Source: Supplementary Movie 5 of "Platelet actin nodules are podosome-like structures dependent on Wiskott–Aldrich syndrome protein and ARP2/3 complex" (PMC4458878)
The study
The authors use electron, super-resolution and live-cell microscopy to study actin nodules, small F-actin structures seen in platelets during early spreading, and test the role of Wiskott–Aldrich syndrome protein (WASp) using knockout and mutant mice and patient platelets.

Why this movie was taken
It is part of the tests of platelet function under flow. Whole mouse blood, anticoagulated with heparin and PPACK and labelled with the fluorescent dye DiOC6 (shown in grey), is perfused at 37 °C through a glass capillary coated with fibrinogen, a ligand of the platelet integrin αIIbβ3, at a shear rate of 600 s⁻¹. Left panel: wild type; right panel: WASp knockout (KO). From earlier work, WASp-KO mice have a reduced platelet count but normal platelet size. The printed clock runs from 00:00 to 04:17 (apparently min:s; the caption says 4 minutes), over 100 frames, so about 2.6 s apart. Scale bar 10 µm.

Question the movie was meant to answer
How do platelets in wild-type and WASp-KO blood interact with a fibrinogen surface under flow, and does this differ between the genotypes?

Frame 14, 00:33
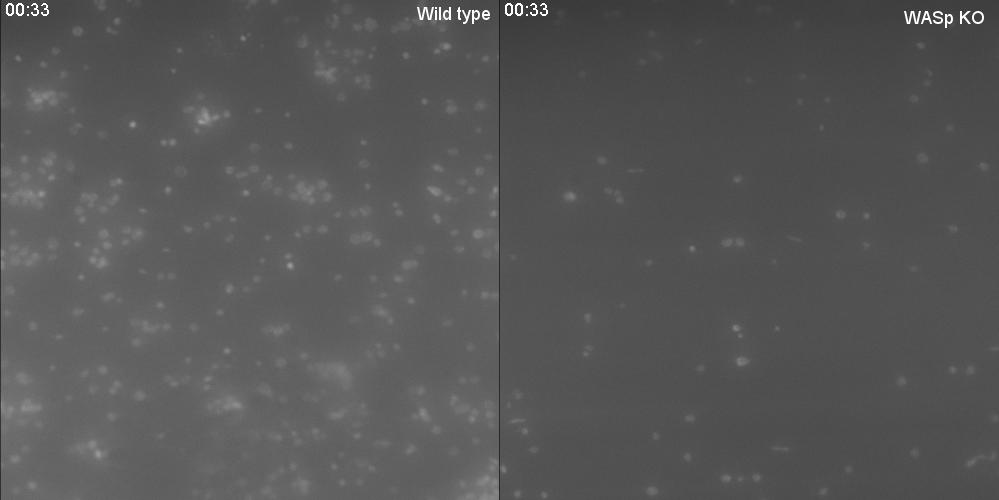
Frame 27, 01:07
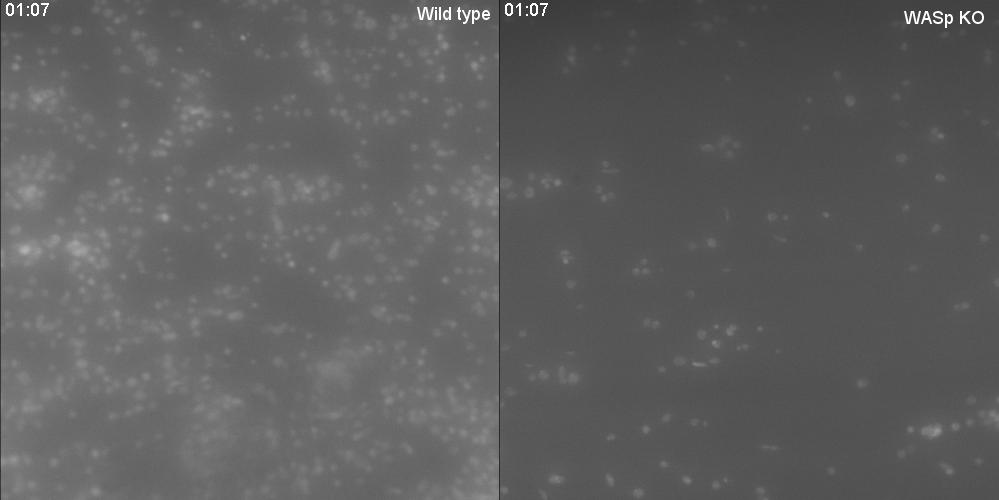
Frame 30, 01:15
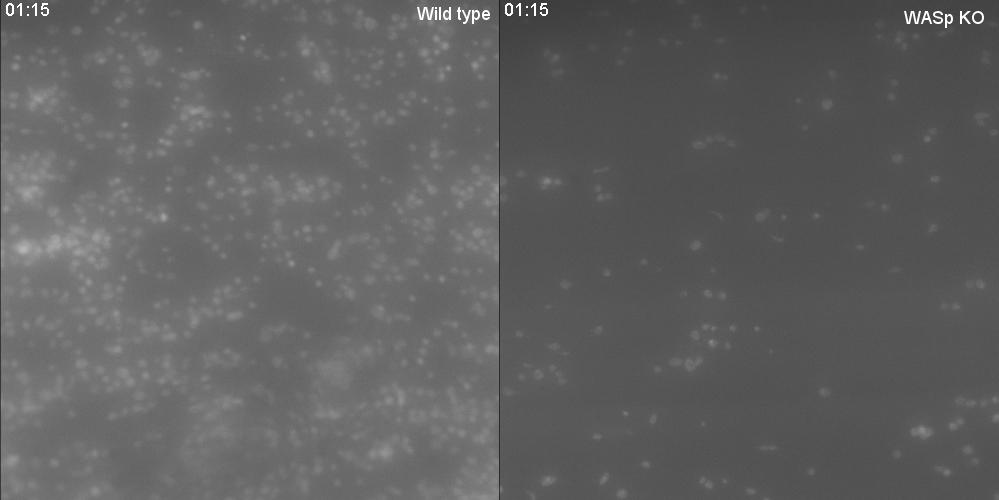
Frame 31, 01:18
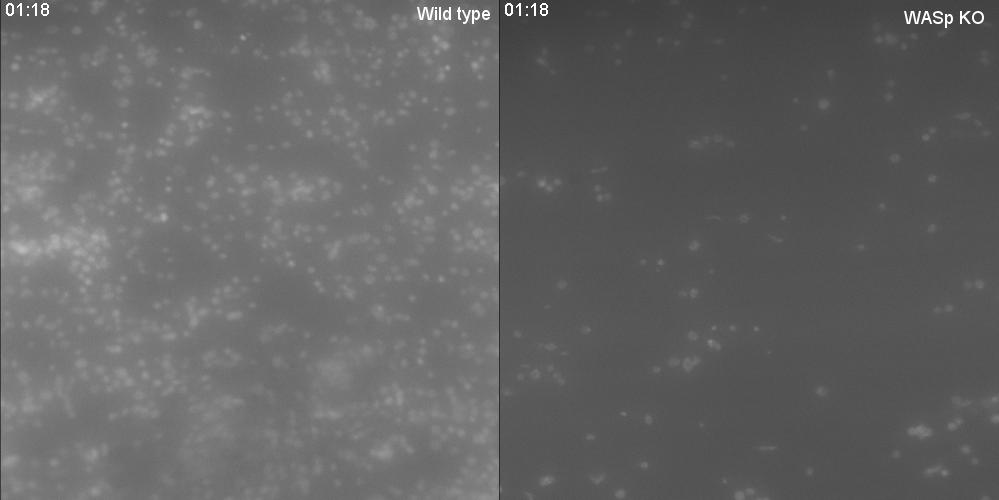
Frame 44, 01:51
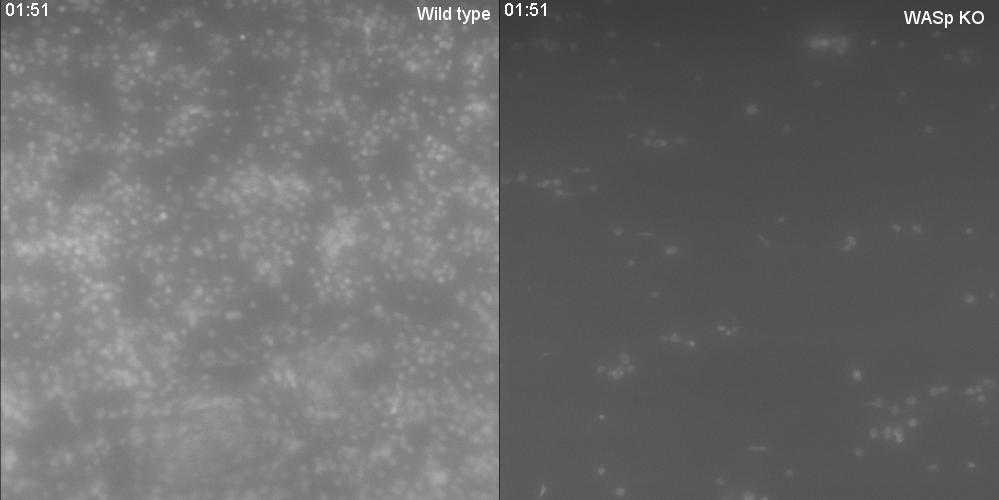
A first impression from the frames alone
WASp-KO platelets are caught on fibrinogen but creep and let go, whereas even isolated wild-type platelets stay put. Seen: from 00:33 to 01:07 about 80% of wild-type but fewer than 10% of KO platelets keep their place. KO cells move downstream at about 0.1–0.2 µm/s in uneven steps. Wild-type cells hold already in the first 30 s, when that field is about as sparse as the KO ever becomes. Established: immobilised fibrinogen normally supports arrest through αIIbβ3; slow translocation is more typical of GPIb–VWF contacts. Inference: KO contacts look like a few integrin bonds that break and re-form without actin reinforcement. The low KO platelet count can explain fewer landings but not the slipping. Released agonist, which depends on count, remains a confound, and there is one field per genotype.

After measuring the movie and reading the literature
Platelets lacking WASp creep instead of stopping
In one recording of flowing blood per genotype, most normal mouse platelets that touched a fibrinogen surface slid for a few seconds and then stopped, whereas most platelets lacking the actin regulator WASp kept creeping downstream or were lost from view; whether the missing protein itself is the cause was not tested.

What could not be tested comes first: there is one fibrinogen field per genotype, no count-matched blood on fibrinogen, no receptor blocker, no actin label, and near-wall flow could not be compared. The movie can therefore show a behaviour but not its cause.

The behaviour is real. A platelet arriving on immobilised fibrinogen must turn a first touch into firm attachment. About 34 s after being seen, 67/80 isolated wild-type seeds were still occupied (chance 5%) against 7/96 knockout seeds (chance 2%) at similar field density; in one non-overlapping window over the whole field, 227/272 against 6/63. Knockout cells crept downstream near 0.2 µm/s in stops and starts. They did not step together (correlation 0.005), so the stage was not moving, and drift injected into the wild-type panel was recovered.

Following cells from arrival sharpens and qualifies this. Wild-type cells creep too, at 0.14 µm/s, then slow to 0.03 by 10-15 s; among isolated arrivals tracked long enough, about 73/87 ended nearly still. Of early knockout arrivals about 3/24 did, of later ones 2/10, and 150/166 later tracks were lost within 34 s. Against a clean split, 31/125 wild-type arrivals were also lost, 24/63 knockout cells stayed within 2 µm for 13 s, and slow knockout tracks rose from 2% to 25% late on. Detachment is less secure than creep, because fast jumps also end tracks.

The interpretation is partly supported. Matched field density and no neighbour effect argue against crowding. But sparse early wild-type fields still received blood with a normal count, so released agonist is not excluded; the paper's count control was on collagen (Supplementary Fig. 8). In the collagen movie knockout cells did not creep, which suggests surface dependence, though shear and receptors also differ and wild-type aggregates tracked poorly there. Unreinforced integrin bonds remain inference. VWF-driven creep is less likely, since the coating was VWF-depleted.

Figure 9 both supports and warns. Knockout cells had almost no lamellipodia and 42% were unspread, which fits weak contacts but could mean failed spreading rather than lost nodules. Yet about 114 knockout cells per field survived a 5-min wash against 284 wild type, 2.5-fold, while the movie's gap exceeds 20-fold (rough), so this field looks extreme.

The source paper reports fewer, less spread platelets, without the time course. In ten searches I found no published WASp case; actin regulators supporting stability under flow are a known kind. Decisive test: count-matched wild-type blood on fibrinogen, with and without ADP, in several mice.

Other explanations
1. Run-to-run difference in coating, flow or handling: 0.3. For: one run per genotype; flow not comparable (1 WT, 3+11 KO streaks); movie gap about 1,500 v 60 detections (crowded WT number rough) against 284 v 114 plotted in Fig. 9g. Against: Fig. 9e-h goes the same way over three experiments, for count and shape, not for creep.
2. Less released agonist through low platelet count: 0.25 as main cause. For: the count-matched control was on collagen only (Supp. Fig. 8); sparse early WT fields still receive count-rich blood. Against: no effect of near neighbours.
3. GPIb-VWF translocation: 0.1. For: similar stop-start motion; plasma VWF present. Against: coating fibrinogen was VWF-depleted, shear 600 s-1. No blocker used.
4. Failure to spread (small contact) rather than nodule loss: 0.4, overlaps with the best explanation; not separable here.
5. Stage drift, identity swaps or density artefact: below 0.03.

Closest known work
Nearest opened: PMC4458878 (source): same assay, fewer and less spread KO platelets at endpoint. Left as new: the time course, i.e. slide-then-stop in WT and continued creep in most KO cells.
PMC5514131 (opened, passages): prostacyclin destabilises preformed thrombi on fibrinogen under flow and reverses stress fibres; same link of actin to holding, but a drug on spread platelets, with more nodules.
PMC5274539 (opened, passages): cortactin/HS1 knockouts keep nodules, spread and aggregate normally on collagen flow; it cites McCarty 2005 (Rac1 needed for lamellipodia and aggregate stability under flow; title only, not opened), the nearest known kind.
PMC10886774 (opened, passages): Cyfip1/Fam49b mutants; collagen flow and migration on fibrinogen; no creep found in passages read.
PMC9604507, PMC12826595, PMC4332209 (opened, passages): no WASp creep or translocation measurement found.
PMC12396298, PMC5382316 (abstracts only): all-integrin loss abolishes adhesion to fibrinogen under flow; ARPC1B loss impairs spreading.
Reports of signalling-deficient platelets translocating on fibrinogen are recalled only.

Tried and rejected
Stage drift (steps uncorrelated). Chance re-occupation by neighbours (small for isolated seeds). Tracker blind to motion in WT (injected drift recovered). Crowding holding cells (no neighbour effect). Dim cells moving faster (rho 0.08). Near-wall flow from streaks: inconclusive, too few. Global phase correlation failed on a software argument and was not repeated. Elongated flow-aligned strings near some KO cells: noted, not explained.

